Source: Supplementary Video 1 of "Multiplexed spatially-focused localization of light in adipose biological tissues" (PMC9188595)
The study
The authors examine how light travels through slices of porcine adipose tissue, using transmitted-light microscopy on a temperature-controlled stage (24–44 °C), optical coherence tomography (OCT) and ray-tracing simulation. The fat came from a food store, was frozen at −25 °C, sliced by hand and brought back to room temperature on a glass slide; slices chosen for the experiments were 500 µm thick.

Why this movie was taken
OCT was used to see the tissue's internal structure, measure slice thickness and obtain the shapes of individual adipocytes. The movie has one panel, an unstained OCT cross-section: width (0–1 mm) across, optical depth (0–1 mm) downwards. Colour is OCT signal strength, from black (0) to white (180), units not given. No time or temperature is printed. The file has no descriptive caption; it is probably one slice filmed while its temperature was changed, but a scan through different positions cannot be excluded.

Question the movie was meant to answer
What does the OCT signal look like within the fat tissue, and does its pattern or depth distribution change during the recording?

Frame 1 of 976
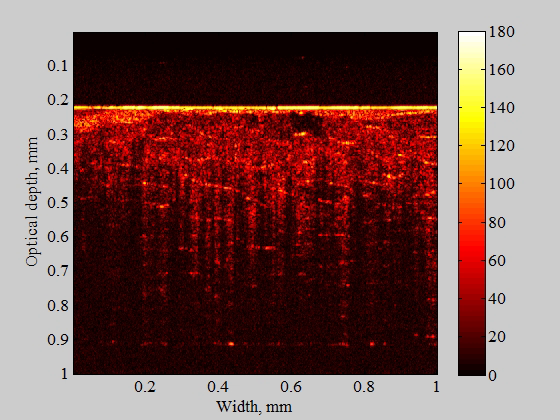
The specimen is dead white fat, so its behaviour is now physical rather than metabolic. In life each porcine adipocyte stores triglyceride in one large droplet, wrapped by a thin rim of cytoplasm and membrane and held in a collagen mesh with watery interstitial fluid. Lipid has a higher refractive index than the fluid around it, so cell borders reflect light and whole droplets can act as small lenses. Pig triglycerides melt over a range of temperatures, and freezing may also have ruptured some cells. The recording probes whether this internal structure, and so the scattering, changes, perhaps with warming.

At the start the tissue scatters strongly. Beneath the flat, intense upper interface, grainy backscatter fills the first 0.2–0.3 mm and hides most cell outlines; partly crystallised lipid inside the droplets probably contributes. Short, nearly horizontal reflections, some under 0.1 mm wide, fit the tops or bottoms of adipocytes. One echo-poor pocket just below the surface, about 80 µm across with a bright lower edge, could be a cell with clear liquid lipid, or a fluid-filled gap. Deeper, signal fades into vertical streaks, as overlying cells shadow or focus the beam. A faint flat line near 0.91 mm is probably the glass: an optical thickness of about 0.69 mm fits a 500 µm fatty slice.

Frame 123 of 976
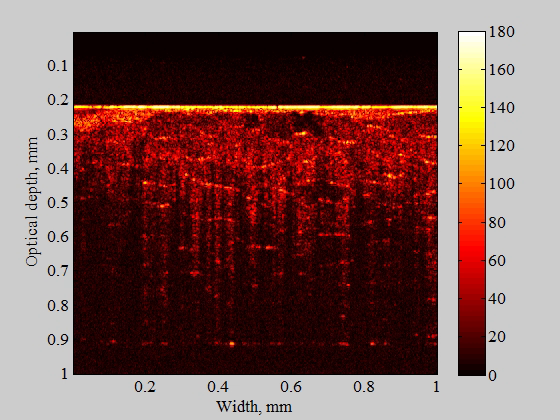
The slice stays structurally the same, but a few cell-sized patches are slowly becoming clearer. The short cell-border reflections, the shadow streaks beneath them and the presumed glass line near 0.91 mm all keep their places. This argues against a scan through different positions and shows that optical thickness has barely changed.

Against that fixed framework, a small patch just under the surface at about 0.49 mm width, faint at the start, is now more distinctly echo-poor. Another, near 0.7 mm width and 0.47 mm depth, has also darkened, so the boundary above it stands out. The original pocket looks slightly extended at its lower edge.

Lost grain between preserved borders fits triglyceride crystals melting inside individual droplets, leaving uniform liquid that backscatters little. Differences in lipid composition or crystal content could make some cells clear first. This is still tentative: the changes are small, no temperature is shown, and slow fluid movement into gaps could look similar. Most of the tissue still scatters strongly.

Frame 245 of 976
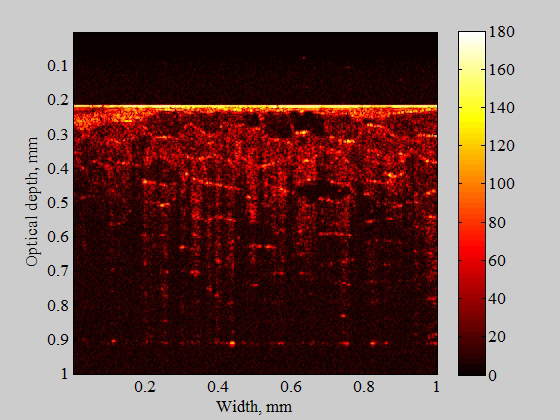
Adipocytes are now clearing one compartment at a time, which strengthens the case for triglyceride crystals melting inside separate droplets. The deep patch near 0.7 mm width has grown gradually into a sharply bounded, echo-poor lens about 0.15 mm wide and 0.05 mm in optical depth, the size of one large flattened adipocyte or two adjoining ones. Grain and border echoes persist beneath it, so this is a local loss of scatterers, not a shadow.

Just under the surface, a compartment beside the original pocket has also darkened, yet a thin reflective wall still divides them. That wall, probably membrane and collagen, favours separate melting over fluid spreading through one gap. Fainter clearing reaches other superficial cells near 0.2–0.4 mm width, and late in the interval a patch appears above the border near 0.25 mm width and 0.44 mm depth.

Cells at different depths clear while close neighbours stay grainy, so droplets probably differ in lipid composition or crystal state. The borders and presumed glass line have not shifted measurably. Without a temperature readout, warming remains an inference.

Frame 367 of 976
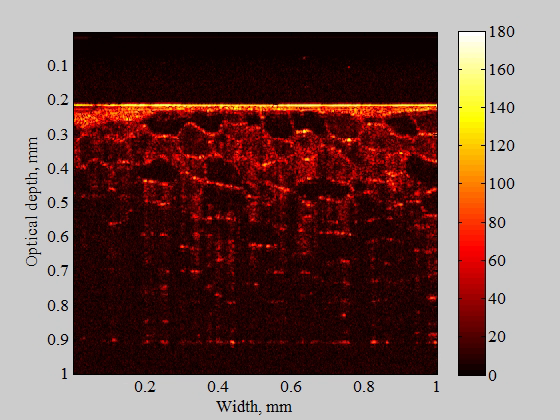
Triglyceride melting is probably spreading through the slice, still cell by cell. The adipocyte above the border near 0.25 mm width and 0.44 mm depth clears first, together with one at similar depth near 0.95 mm width. Superficial cells near 0.25, 0.37 and 0.9 mm clear more gradually. Later, the cell above the sloping border near 0.4 mm width empties of grain, while clearing also develops beneath that border. The early deep lens has stopped growing, as expected if a membrane confines each melting droplet.

Loss of internal grain now exposes the scalloped membrane and collagen walls as a network. Those walls and the presumed glass line hold their places, so cells appear to clear without collapsing or draining.

Vertical streaks below about 0.5 mm have weakened, while deep borders persist and parts of the glass echo look more continuous. Less scattering overhead probably reduces multiply scattered light, so darkening at depth alone does not prove that deep cells have melted.

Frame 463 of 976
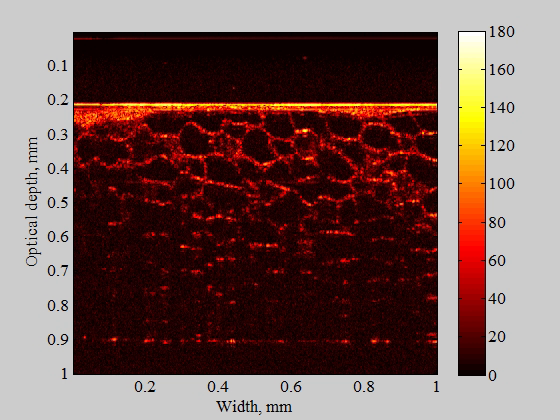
Most adipocytes in the upper half of the slice now lose their internal scatterers, as expected if the tissue has entered the main melting range of its triglycerides. The cell near 0.33 mm width and 0.31 mm depth clears early. Larger neighbours near 0.5 and 0.83 mm stay grainy longer, then empty gradually over the middle and later part of the interval. Pockets near 0.63 and 0.9 mm still hold some grain, perhaps from higher-melting lipid or small cells and matrix that the beam cannot resolve.

Closed, polygonal walls persist around the cleared cells, so the lipid probably liquefies in place rather than leaking out. The bright wedge under the surface at the left edge barely changes and may be connective tissue or cut debris.

Deep streaks have almost gone, leaving discrete borders and a sharper presumed glass line. Surface and glass line rise together by about 3 µm, so the optical distance between them stays at 0.69 mm although scatter at 0.3–0.4 mm depth falls faster than before. The slice therefore does not thin optically while its fat clears. Melting lowers the refractive index of fat but also expands it, so the two effects may offset each other.

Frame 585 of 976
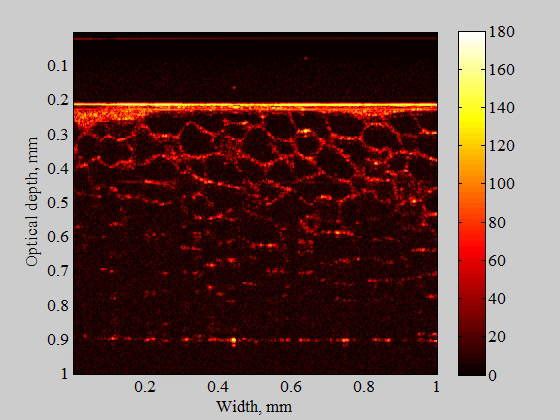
The remaining grainy adipocytes are now giving up their internal scatterers, while those that cleared earlier stay clear. The pocket near 0.63 mm width and 0.32 mm depth, already much fainter, loses its last grain early in the interval and by the middle is a closed, round cell about 60 µm across. It was therefore a small adipocyte finishing its melt, rather than unresolved matrix. A cell near 0.2 mm width and 0.33 mm depth also empties, and small compartments near 0.88 mm resolve more gradually.

Clearing now exposes steep walls down to about 0.55 mm; one near 0.73 mm width separates deep neighbours, and a small ring emerges late near 0.65 mm. Melting there, or simply less scattering overhead, could reveal them.

Grain persists near 0.43 and 0.93 mm width, perhaps from still-solid fat or connective tissue.

The upper network keeps its architecture, so there is no sign of cells there rupturing. Yet with the surface now almost still, the presumed glass line begins to rise, shortening the surface-to-glass distance by about 3 µm. Cell echoes in the upper and middle slice hold their depth, so the loss lies near the base, where fat may be flattening or fluid leaving.

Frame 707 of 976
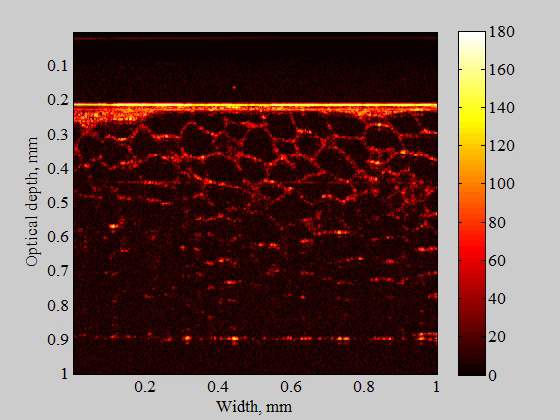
Melting now looks largely complete in the upper slice, and what remains is finishing in small, late compartments. Near 0.43 mm width and 0.33 mm depth, the grain thins gradually until walls show through, so much of it was probably solid lipid. The speckle near 0.93 mm changes its pattern but persists, which favours connective tissue or very small compartments, though high-melting fat is still possible.

Some walls themselves change. The upright wall between two adjoining cells near 0.36 mm width and 0.41 mm depth fades out, the ring near 0.65 mm breaks into an arc and mostly fades, and a strong echo appears late near 0.11 mm width and 0.57 mm depth. Tissue and glass echoes creep sideways together by 2–3 µm, so the beam is probably crossing the cells at a slightly different level. Two droplets merging where the wall vanished cannot be excluded.

Most large walls persist, without widespread collapse. The surface stays still while the presumed glass line rises about 5 µm. Echoes in the upper two-thirds of the slice keep their depth within about 1 µm, so the slice is probably thinning or settling near its base; a lower refractive index throughout the liquid fat would have shortened the upper part as well.

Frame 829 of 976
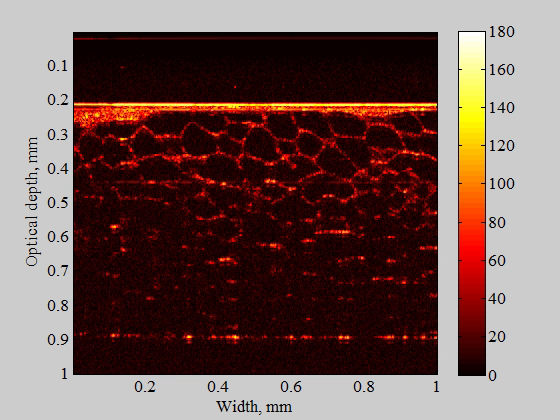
The slice is finishing its slow transition to liquid fat, with the remaining change confined to small or deep compartments. The speckle near 0.93 mm width and 0.45–0.5 mm depth thins gradually and, late in the interval, begins to break into small, wall-like loops. That shifts the balance toward tiny, late-melting adipocytes, though connective tissue may contribute. Grain near 0.43 mm width and 0.33 mm depth drops almost to the level of a cleared cell, and a lobed cell near 0.7 mm width and 0.46 mm depth gains a clearer outline.

The large superficial cells keep their shapes, so liquid lipid still seems contained there. Deeper, the echo near 0.72 mm width and 0.59 mm depth becomes more continuous while others fade. Tissue and glass creep sideways by another 2–3 µm, so a slightly different section through the walls is the simplest explanation. The surface-to-glass distance shortens by another 3 µm or so, again mostly near the base.

A straight, faint line at 0.44 mm crosses clear cell interiors and keeps a fixed distance below the surface. It is probably an instrumental reflection and now overlies the real, sloping cell border near 0.25 mm width.

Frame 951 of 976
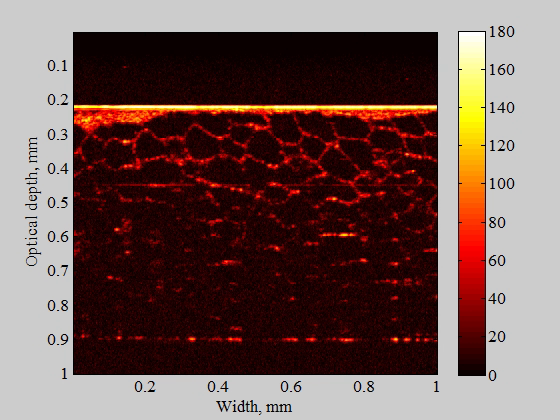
The fat appears to have reached a steady, liquid state: cleared adipocytes stay empty of grain and their walls change very little until about frame 937. That plateau fits droplets whose triglyceride crystals have almost all melted, with the lipid still contained in the large cells. The surface-to-glass distance shortens by only another 2 µm or so.

The whole specimen then starts to move. Surface, cell network and presumed glass line sink together by about 0.01 mm over roughly a dozen frames, fastest near frames 939–945, while the tissue and glass echoes sway several micrometres to one side and back past their starting place. Walls look smeared while this lasts, as motion during acquisition would produce. A shared, continuous movement points to the slice, stage or instrument shifting, not to a change inside the fat.

Most large cells remain recognisable and the surface-to-glass distance changes by only about 2 µm, which argues against sudden collapse or leakage. Some junctions and deep echoes rearrange, so the beam probably crosses a slightly different plane; differences in wall shape should not be read as cells deforming.

The straight line at 0.44 mm moves with the surface, supporting a ghost reflection.

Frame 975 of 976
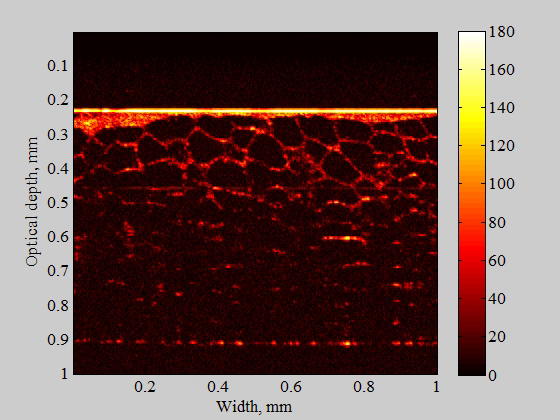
The fat stays in its liquid, transparent state to the end: large adipocytes remain free of grain and none visibly turns cloudy again, so there is no sign of recrystallisation. What changes is probably which part of the tissue is being sampled. Surface, network, ghost line and presumed glass line move about another 0.01 mm deeper together, in steps that last until about frame 969 and then nearly stop, with a sideways shift of about 5 µm. Meanwhile a cell near 0.42 mm width and 0.4 mm depth gains a fuller outline, a small grainy cluster emerges near 0.63 mm, and deep echoes swap. Cells crossed at a slightly different level would do this, though slight softening or settling could contribute. The surface-to-glass distance is unchanged within about 1 µm, arguing against collapse.

Continued movement of the slice, stage or instrument fits this shared, stepwise drift.

The bright layer under the surface still scatters strongly, so cut debris or connective tissue is likelier there than intact, melted cells. Overall, diffuse scattering has given way to wall reflections, consistent with triglyceride melting, although temperature was never shown.

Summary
Porcine adipocytes store triglyceride in large droplets held within membrane and collagen walls. Partly crystalline fat probably scatters light inside each droplet, while liquid fat is nearly uniform, leaving reflections mainly from the walls. No clock is shown, so timing is by frame.

At frame 1, grainy scatter hid most cells. By frame 245, a few compartments had cleared, including superficial pockets and a deep one near 0.7 mm width. Clearing then spread cell by cell through the upper slice by frame 463. By frame 585, a polygonal wall network was exposed, and small late compartments continued clearing to about frame 829. Deep vertical streaks gave way to discrete echoes and a clearer presumed glass line.

Most large walls persisted, so lipid in the upper slice probably melted in place. From about frame 500 the deepest part of the slice slowly lost optical thickness. From about frame 937 to 969, surface, tissue and glass moved together, changing which cell profiles were sampled. No cell visibly turned grainy again.

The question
The movie answers the descriptive question clearly: OCT signal changes from diffuse, grainy backscatter with deep streaks (frames 1 and 245) to thin walls around echo-poor adipocytes (frames 585 and 829). Its depth distribution also changes. Mean signal between 0.3 and 0.4 mm falls by more than half, from about 41 to 18 on the colour scale, and between 0.4 and 0.5 mm from about 30 to 16; below 0.7 mm the mean barely changes, but reflections become discrete. Stable landmarks through frame 829 show that this is essentially one site changing, with only a slow sideways creep of about 0.01 mm, not a scan; comparison with frame 975 is complicated by movement.

The cause is answered only partly. Melting during warming fits the gradual, cell-by-cell clearing. In another study, warming porcine fat from 12 to 35 °C likewise lowered OCT scattering and revealed thin, bright cell borders (PMC11895999). Here no temperature is shown, and deep darkening may also reflect less multiple scattering overhead.

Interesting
First, neighbouring adipocytes cleared at different times, and one deep compartment preceded many shallower ones. The median half-clearing frame was about 330 just under the surface and 370–390 from 0.3 to 0.55 mm, with no steady progression. A simple heat front would not predict this; heating fat from one side did make clearing sweep across the tissue (PMC11895999). Cells may differ in fatty acids, crystal form or nucleation. I am fairly confident of the pattern, not its cause. Repeated freeze–melt cycles with Raman mapping could separate fixed composition from chance crystallisation.

Second, large compartments kept their walls after freezing and apparent melting. Collagen and membrane may still confine lipid, though OCT cannot prove the membranes intact. One wall between two cells faded between frames 585 and 707, probably because the section drifted, though droplet merging is possible. Confidence is moderate. Membrane and lipid dyes, with collagenase-treated controls, could test for leakage.

Third, the surface-to-glass optical distance stayed at 0.69 mm through the main clearing, then fell smoothly to about 0.677 mm between roughly frames 500 and 935. Tissue echoes down to about 0.7 mm kept their distance from the surface within about 2 µm, so nearly all of the loss, about 11 µm, lay deeper. A falling refractive index throughout the liquid fat would have shortened the upper part too. Thinning near the base is likelier: late-melting cells flattening, oil or fluid leaving the lower cut face, or a gap at the glass closing. Confidence is good for the shift and its depth, low for the cause. A lipid dye imaged at the glass, with independent thickness measurements during heating and cooling, would distinguish these.

